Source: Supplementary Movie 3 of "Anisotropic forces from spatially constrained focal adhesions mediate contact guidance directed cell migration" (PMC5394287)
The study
The authors plate human breast and pancreatic carcinoma cells on collagen-coated substrates that are either flat or patterned with parallel ridges and grooves, as a model of aligned collagen fibres. They examine cell shape, migration, adhesions and actin to ask how cells sense such a pattern.

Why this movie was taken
It follows adhesions in one living cell soon after plating on the patterned substrate. The cell is an untreated MDA-MB-231 (human breast carcinoma) cell expressing GFP-paxillin, a marker of focal adhesions, shown in greyscale. Single panel. The regular vertical stripes are presumably the substrate pattern; which stripes are ridges and which are grooves is not stated. Most substrates in the study had ridges and grooves 800 nm wide, but the size used here is not given. The printed clock runs from 5 to 30 min; its zero point is not stated. The 26 frames suggest about 1 min per frame (inferred). Scale bar 20 µm.

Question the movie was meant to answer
How do the size, orientation and position of paxillin-marked adhesions, and the outline of the cell, behave over this period on the patterned substrate?

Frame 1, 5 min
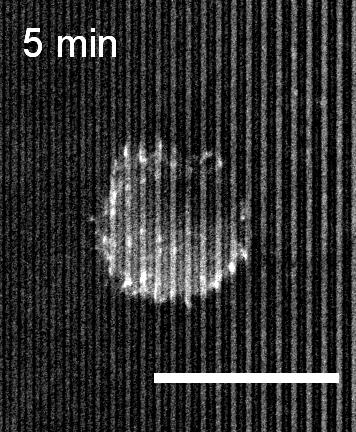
This breast carcinoma cell is in early spreading, attached to the collagen-coated pattern but not yet polarised. In cells generally, integrins bind collagen and cluster, and paxillin joins them on the cytoplasmic side with talin and other adaptors, linking the matrix to actin. Actin polymerisation pushes the margin outward and seeds small nascent adhesions; those that engage actin flow and myosin tension can grow into elongated focal adhesions, while most of the rest disassemble within a few minutes [PMC10584152]. Ridges could bias this cycle by restricting where adhesions form or the direction in which they lengthen, and the movie tests whether adhesions and cell outline come to follow the pattern.

At 5 min the cell is still nearly round, about 16–18 µm across, with no clear long axis. GFP-paxillin is concentrated in small patches around the margin, most densely along one end and one flank, as expected if new adhesions form where the edge is advancing. Many patches sit on the brighter stripes, and some at the two ends are already slightly elongated along them, so the pattern is probably shaping adhesions already. The stripes also glow outside the cell, so faint streaks beneath it cannot be counted as adhesions. Their spacing, about 1.6 µm, fits 800 nm ridges and grooves.

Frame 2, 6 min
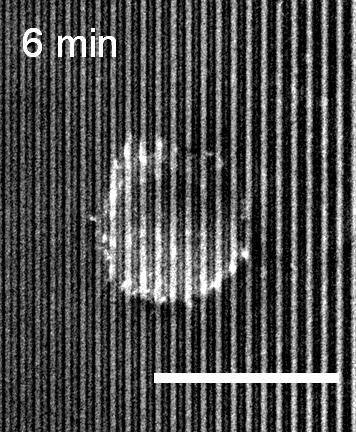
The cell is beginning to push out its sparse end along the pattern while its marginal adhesions stay in place. The outline is still nearly round, but the sparse-end margin has advanced by roughly 0.7 µm in this minute, while the dense end has hardly moved. Three paxillin patches at the sparse end persist on neighbouring stripes and now look more continuous along them, as would happen if actin-driven protrusion were carrying adhesions outward on the pattern. The whole pattern has brightened too, probably a focus change, so extra signal on the stripes is not safe evidence of paxillin recruitment.

Losses are also unsafe. A small spot on one flank has weakened by about a third, and part of a thin arc bridging a gap between stripes at the sparse end is fainter, but the cell's own paxillin signal has dropped somewhat as well. Nascent adhesions may be disassembling there, or they may have left focus. One patch between stripes beside the dense end has compacted into a bright spot, so contacts off the stripes can hold. Selective survival on the stripes is possible but not shown.

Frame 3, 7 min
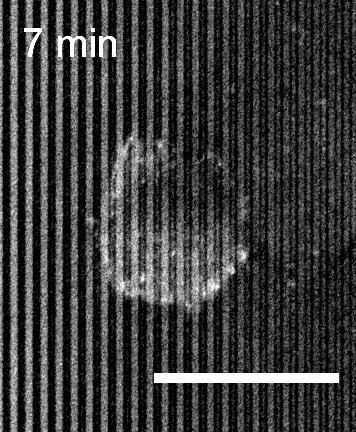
The cell is still holding its early-spreading footprint: its margin has moved by less than 0.5 µm, and it remains roundish with no long axis. The long paxillin patches on neighbouring stripes at one end and along the adjacent flank have dimmed, leaving a thin, curved rim there. This probably does not mean the adhesions disassembled. The bright stripes have moved by about half a repeat while the cell stayed put, so the focal plane has probably shifted between ridge tops and groove floors.

That weakens the earlier evidence for adhesions lengthening, because bright stripes do not mark a fixed part of the pattern. The thin arc across a gap at the sparse end is still present, so its fainter look a minute ago was not a lasting loss.

Paxillin patches persist around the dense end and up its flank, where the cell probably keeps its strongest integrin–actin attachments. One spot just inside this margin now lies between bright stripes, in line with a stripe that was bright a minute ago. Ridge and groove adhesions probably occupy different heights, so judging alignment needs frames at matching focus.

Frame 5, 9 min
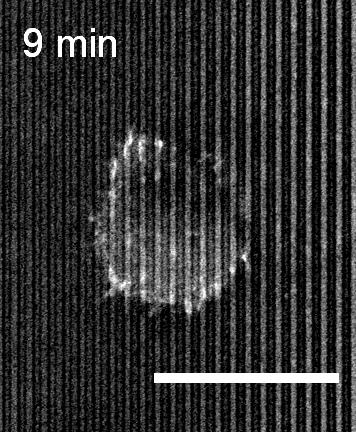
The cell is extending its sparse end along the pattern, with its strongest paxillin adhesions on one set of stripes, probably because collagen-bound integrins cluster on one level of the relief, ridge tops or groove floors. Under the cell, the bright stripes have shifted back by about half a repeat. With them, the adhesions at the sparse end and its adjacent flank reappear as separate streaks on neighbouring stripes, up to about 2 µm long and mostly parallel to them. Their return supports a focus effect, rather than disassembly, as the cause of the dimming at 7 min, and restores the earlier evidence for alignment. The leading streak now reaches about 0.7 µm further out than at 7 min and about 1.5 µm further than at 5 min, while the adhesion at the sparse end's other side keeps its place. Actin-driven protrusion is therefore probably following the stripe ahead of an anchored contact.

At the dense end, patches also sit on these stripes, and one at the tip was already brightening before the shift finished, so it may be gaining paxillin. The margin there has advanced by much less. The cell is still roundish: its adhesions follow the pattern more clearly than its outline does.

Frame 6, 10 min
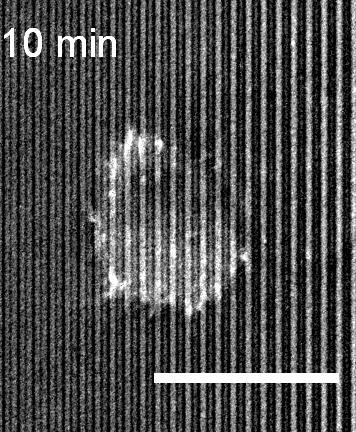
The cell is consolidating its adhesions along the pattern while its outline stays roundish. The same stripes are bright as at 9 min, so positions compare better, although the whole pattern has brightened. At the sparse end and its adjacent flank, the paxillin streaks stay on the same stripes without clear sliding, as expected for adhesions anchored to collagen. Their extra brightness and width may just reflect the brighter image.

On the flank beside the dense end, a compact spot seems to have become part of a streak about 3 µm long, but this is not growth: the stripe there is bright everywhere, and the cell's diffuse paxillin ends at the same place as before. The spot itself has weakened slowly since 5 min.

A neighbouring patch between stripes also persists at steady strength, arguing against survival on the stripes alone. Meanwhile, the faint arc crossing a gap at the sparse end continues to fade, probably by disassembly, and a small paxillin-bearing projection on the opposite flank has become more distinct, probably a local actin-driven probe.

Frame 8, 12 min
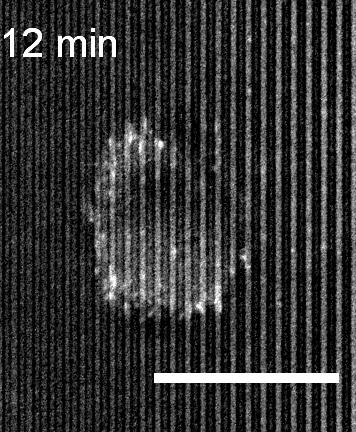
The cell is extending its sparse end while turning over adhesions around its margin. The same stripes are in view, but the image has dimmed, so gains are more convincing than losses. At the sparse end, fine paxillin streaks now reach about 1 µm further along the pattern. The dense end's rim has advanced by only about 0.3 µm, but a patch at its corner has gained paxillin strongly since 11 min and lengthened outward on its stripe. Actin-driven protrusion probably seeds new adhesions here, making the cell slightly longer along the stripes (about 21 by 17 µm). Small patches also appear further out on the flank beside the sparse end, so spreading is not purely axial.

On the opposite flank, a compact spot stays on its stripe, and the neighbouring projection persists between stripes and touches the next one; neither shows disassembly. At the dense end's other corner, a branch across a gap has faded while patches along its stripe remain, consistent with selective stabilisation along the pattern, though dimming may contribute.

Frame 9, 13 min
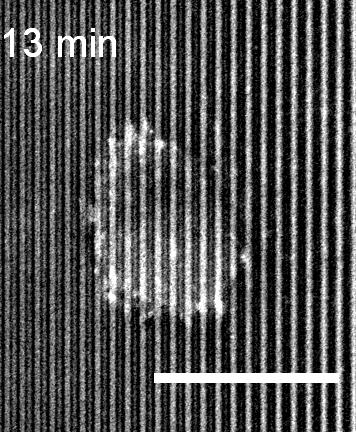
The cell is holding its attachments and consolidating along the pattern, with little further spreading. The same stripes are in view but much brighter, so brightness alone cannot show growth. Paxillin streaks at the sparse end stay in place, as expected for integrin adhesions anchored to collagen. The sparse end has stopped advancing, whereas the dense end reaches up to about 0.5 µm further along its stripes, a small gain that brightening could exaggerate.

On the flank beside the dense end, a long bright streak beside the lateral projection is mostly the brighter stripe itself with the edge of the cell's diffuse paxillin; the compact spot on it has not grown.

The neighbouring projection still bridges to the next stripe, probably a stable lateral probe, in the same place and about as strong as at 5 min. At the dense end, a patch straddling a stripe's edge now looks more centred on it, perhaps through selective stabilisation there, but a focus change could do the same. The outline remains only slightly elongated.

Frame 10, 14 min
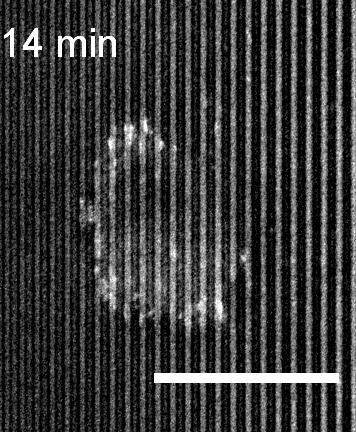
The cell is probing sideways across the pattern while its end adhesions hold. The whole image has dimmed, so paxillin gains count for more than losses. The clearest gain is on the flank beside the sparse end, where faint patches have sharpened into a small cluster that bridges a gap and reaches the next stripe, about 1.5 µm beyond the main rim. Actin-driven protrusion has probably carried integrins across, allowing new adhesions to form. At the dense end's corner on the same flank, paxillin also stands out more in the gap between stripes, so early adhesions are not confined to one level of the relief.

The streaks at both ends stay on their stripes, consistent with firmer anchorage along the pattern, and the patch at the dense end's other corner has strengthened despite the dimming. The lateral probe on the opposite flank persists too, still at the place it held at 5 min. The cell's interior has dimmed with the stripes, which does not show adhesion loss. Overall, adhesions at the ends remain better aligned than the outline.

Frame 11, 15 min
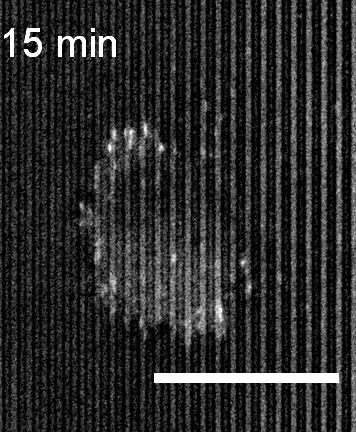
The cell is pushing its dense end further along the pattern while making a new attachment on one flank. Paxillin streaks on several stripes there now reach about 1–1.5 µm further out, beyond the roughly 0.5 µm shift in the same direction shared by most other adhesions, probably stage drift. The image has dimmed again, so this gain is convincing. The brightest patch has only moved with that shared shift, suggesting an anchored adhesion with actin-driven protrusion seeding weaker adhesions ahead of it. Fainter paxillin also fills the gaps behind this rim, so contact may not be confined to the stripes.

On the flank beside the dense end, a new spot has formed on the same stripe the lateral probe reached, about 3 µm toward that end. The probe has probably given protrusion a foothold there. The sparse end has not advanced; its patches look more compact, though dimming may contribute. Growth is therefore lopsided. On the opposite flank, the cluster keeps its outer part on the new stripe while its inner part fades.

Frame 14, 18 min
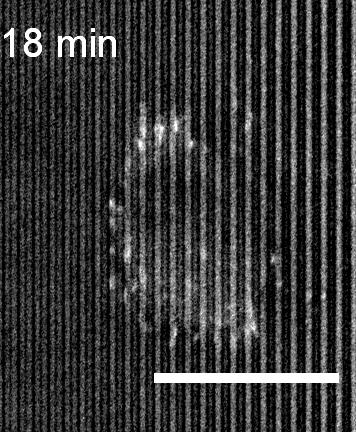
The cell is gaining a row of attachments one stripe further out on the flank beside the sparse end. The cluster there has resolved into compact spots, and two more have appeared along the same stripe toward the dense end, making a row about 8–9 µm long. Protrusion probably crosses the gap and integrins then engage collagen at intervals, so sideways spreading proceeds stripe by stripe.

The ends keep extending along the pattern. At the dense end's far corner, the strongest paxillin has moved to the outer part of its streak, suggesting recruitment distally and loss behind. At the sparse end, which had paused since 12 min, a new streak appears from 17 min on the outermost stripe and extends the tip by about 1.5 µm. The adhesions behind it hold their places, so protrusion is probably running ahead of anchored contacts. On the other flank, the lateral probe persists; the spot beside it is weaker than at 17 min, but it has flickered with focus, so a loss is not shown.

All adhesions, including an interior spot, also moved together across the pattern, by one repeat at 16 min and another at 18 min, about 3 µm in all. This is probably sample drift, which the repeating stripes would hide, rather than migration.

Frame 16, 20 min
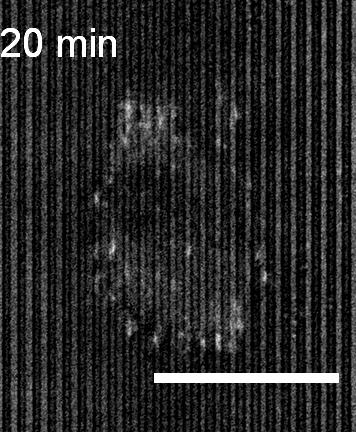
The cell is moving its anchorage outward at both ends, so its adhesion footprint is lengthening along the pattern: about 27 by 18 µm, against 21 by 17 µm at 12 min. After allowing for another shared shift of about one stripe repeat, back the other way and probably drift, some patches at the dense end sit up to about 1 µm further out. Two patches have become sharper and a faint corner nearest the spot-bearing flank now holds a distinct patch. These gains stand out in a dimmer image, so paxillin is probably being recruited where actin-driven protrusion meets collagen.

At the sparse end, the streak that appeared at 17–18 min has about doubled its paxillin and now forms the tip, while the older adhesions behind it have weakened by roughly a third to a half. The intermediate stripes are also clearer, so focus between relief levels may contribute, but it does not easily explain a gain and losses at the same end. Forward replacement is more likely: contacts grow near the tip and disassemble behind.

On the opposite flank, the lateral probe persists and the spot nearer the dense end has strengthened. The row beside the sparse end keeps its spots, though those nearer the dense end have blurred.

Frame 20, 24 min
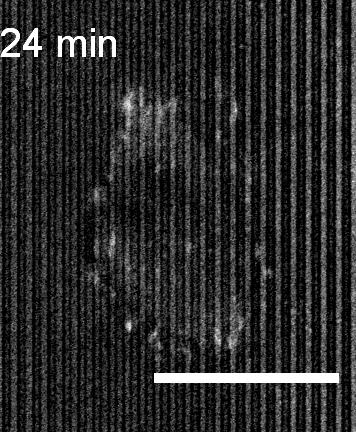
The cell is adding a little length at both ends while redistributing paxillin within them, so its footprint is now about 29 by 19 µm. Beyond a shared shift of about 0.5 µm toward the sparse end, probably drift, each end has gained roughly 0.5 µm, with fine streaks at the sparse end reaching out mostly after 22 min. The strong patch near the sparse tip has held its paxillin since 20 min, as expected if protrusion has gained an anchor. The older adhesions behind it have continued to fade through changes of focus, which supports disassembly rather than an optical effect.

The dense end is remodelling more than it is growing. One corner patch has condensed into a compact spot, and another patch near the opposite corner has strengthened, while a patch further along the rim has faded progressively, probably by disassembly. Faint arcs crossing the gaps now lie slightly ahead, suggesting exploratory contacts not yet aligned.

Sideways attachments hold without advancing much: both spots on the two-spot flank remain in place, the stronger one slightly weaker, and the row on the other flank persists.

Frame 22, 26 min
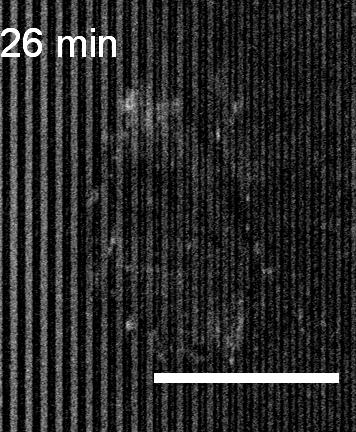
The cell is keeping its elongated footprint while probing a little further at the dense end; most of the apparent weakening is probably optical. Adhesions changed little from 24 to 25 min, then dimmed together at 26 min as the stripes under the cell changed phase, much as at 7 min. The strong patch at the sparse end stays in place but now lies between bright stripes, so its blurring is not good evidence of paxillin loss. Spots on both flanks also persist, though fainter.

One gain stands out against this dimming: at the dense end, a small paxillin spot now lies about 1 µm ahead of its neighbouring patch, along the pattern. Actin-driven protrusion has probably seeded a new contact there. The strong patch on the next stripe has nearly gone, through either turnover or defocus.

Compact spots also stand out along the flank nearest the new contact, but different relief levels coming into focus could reveal existing adhesions.

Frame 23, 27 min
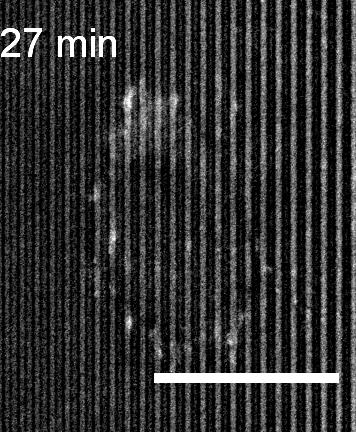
The cell is holding its elongated adhesion footprint along the pattern, still about 29–30 by 19 µm, while moving contacts outward at the dense end. As the stripes under the cell return to their earlier phase, the sparse end's strong paxillin patch reappears as an elongated streak on its stripe without sliding. The two patches on the same flank and the compact dense-end corner spot sharpen in place too, so much of the 26 min weakening was optical, as expected if integrins remain anchored to collagen on one relief level.

At the dense end, the strong patch I described as nearly gone has not regained its paxillin, although its stripe is bright again and the patch on the neighbouring stripe has nearly doubled; this favours gradual turnover over defocus. The new contact ahead of that neighbour persists, now forming a short streak with it along the stripe, so it was probably a real gain. Nearer the compact corner spot, a fading contact has been joined by a stronger one about 2 µm further out, another sign of forward replacement. The compact spots on the nearest flank have faded, through depth change or brief contact; the small projection there persists.

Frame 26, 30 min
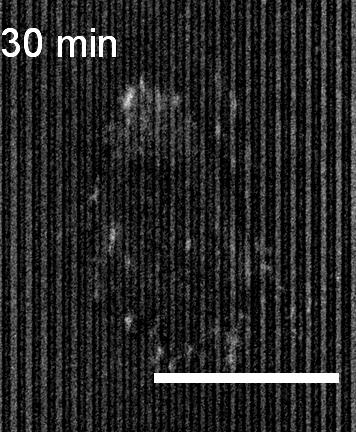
The cell is ending the sequence with its elongated footprint anchored, about 30 by 19 µm, and is still seeding small contacts at the dense end, whose faint paxillin spots now lie ahead of its older patches. The pattern dims from 28 min and both relief levels become visible under the cell, so some weakening of the streaks reflects focus; at the sparse end, though, the older streaks have been fading since 20 min, so loss contributes. The strong patch there persists through the dimming with its outer part leaning across the stripe edge, so even a durable adhesion is not strictly confined to one level. A fine tip remains on the next stripe.

Inside the margin, one spot becomes clearer, but it is the same interior contact seen since about 8 min, which has kept its place relative to the other anchored adhesions. Another, near the two-patch flank, is probably also an existing contact that stands out as the diffuse signal fades. The flank patch nearer the sparse end has thinned into a slightly oblique streak.

Since 5 min, the cell has gone from nearly round to about 1.5 times longer than wide. Adhesions elongated along the pattern before the outline did, consistent with aligned anchorage guiding actin-driven spreading, though the movie cannot prove that cause.

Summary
Integrins bind collagen on the pattern, paxillin gathers at these sites, and actin-driven protrusion probably seeds further contacts ahead of them. At 5 min the carcinoma cell was nearly round (about 16–18 µm), with paxillin patches concentrated at its margin and a few already elongated along the stripes. From 5 to 12 min its sparse end led, advancing about 2.5 µm along the pattern against about 1 µm at the dense end, to give a footprint of about 21 by 17 µm. The dense end then advanced about 2 µm at 12–15 min, and both ends extended at 17–20 min, to about 27 by 18 µm. Growth slowed to about 29 by 19 µm at 24 min, and the dense end added roughly another 1–1.5 µm by 30 min. At the sparse end, a new patch near the tip gained paxillin at 17–20 min while older adhesions behind it faded and did not recover; the dense end showed similar replacement. Sideways, the cell made small contacts on neighbouring stripes that mostly held but led to little further spreading. The sudden dimming at 7 min and much of that at 26 min reversed and was probably a focus effect.

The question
The movie answers it partly. Orientation is clearest: at 9–14 min most elongated adhesions run parallel to the stripes, although arcs and flank patches cross gaps. Position is also fairly clear: adhesions are mainly marginal and strongest at the ends, with a few interior spots, and they stay where they form while new ones appear further out. The outline changes from nearly round at 5 min to about 1.5 times longer than wide at 24–30 min, gaining about 12 µm in length but only about 3 µm in width. Size is poorly answered: streaks reach about 2–3 µm, but changing focus and brightness hide any steady growth. One cell without a flat control cannot show that the pattern caused elongation, nor whether adhesions favour ridges or grooves.

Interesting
First, the ends took turns: the sparse end led at 5–12 min, the dense end at 12–15 min, both at 17–20 min, and the dense end again after 24 min. The ends may compete for actin or adhesion proteins without stable front–rear polarity. Confidence is moderate; imaging actin and paxillin together, with Rac activity, in many cells would test it.

Second, several sideways contacts were durable yet unproductive. The lateral probe held one place from 5 to 30 min and the leading spot on the other flank from 14 to 30 min, while adhesions behind the advancing ends were replaced within about 10 min. Elongation may depend less on how long a contact lasts than on whether the next can form without skipping a gap, as proposed for tumour cells on aligned fibres under myosin inhibition [PMC5662575]. Confidence is low to moderate, since one cell offers few contacts; varying groove width and measuring contact lifetimes and traction would help.

Third, diffuse paxillin signal inside the margin, strong at 5 min, fell to about a fifth by 20 min and was almost gone by 26–30 min, whereas the brightest late patches held. Uniform bleaching alone would not easily do this. Paxillin may move from a diffuse pool into adhesions, but the cell may also thin as it spreads, or lift out of focus. Confidence is low; TIRF with a membrane marker and bleaching controls would separate these.

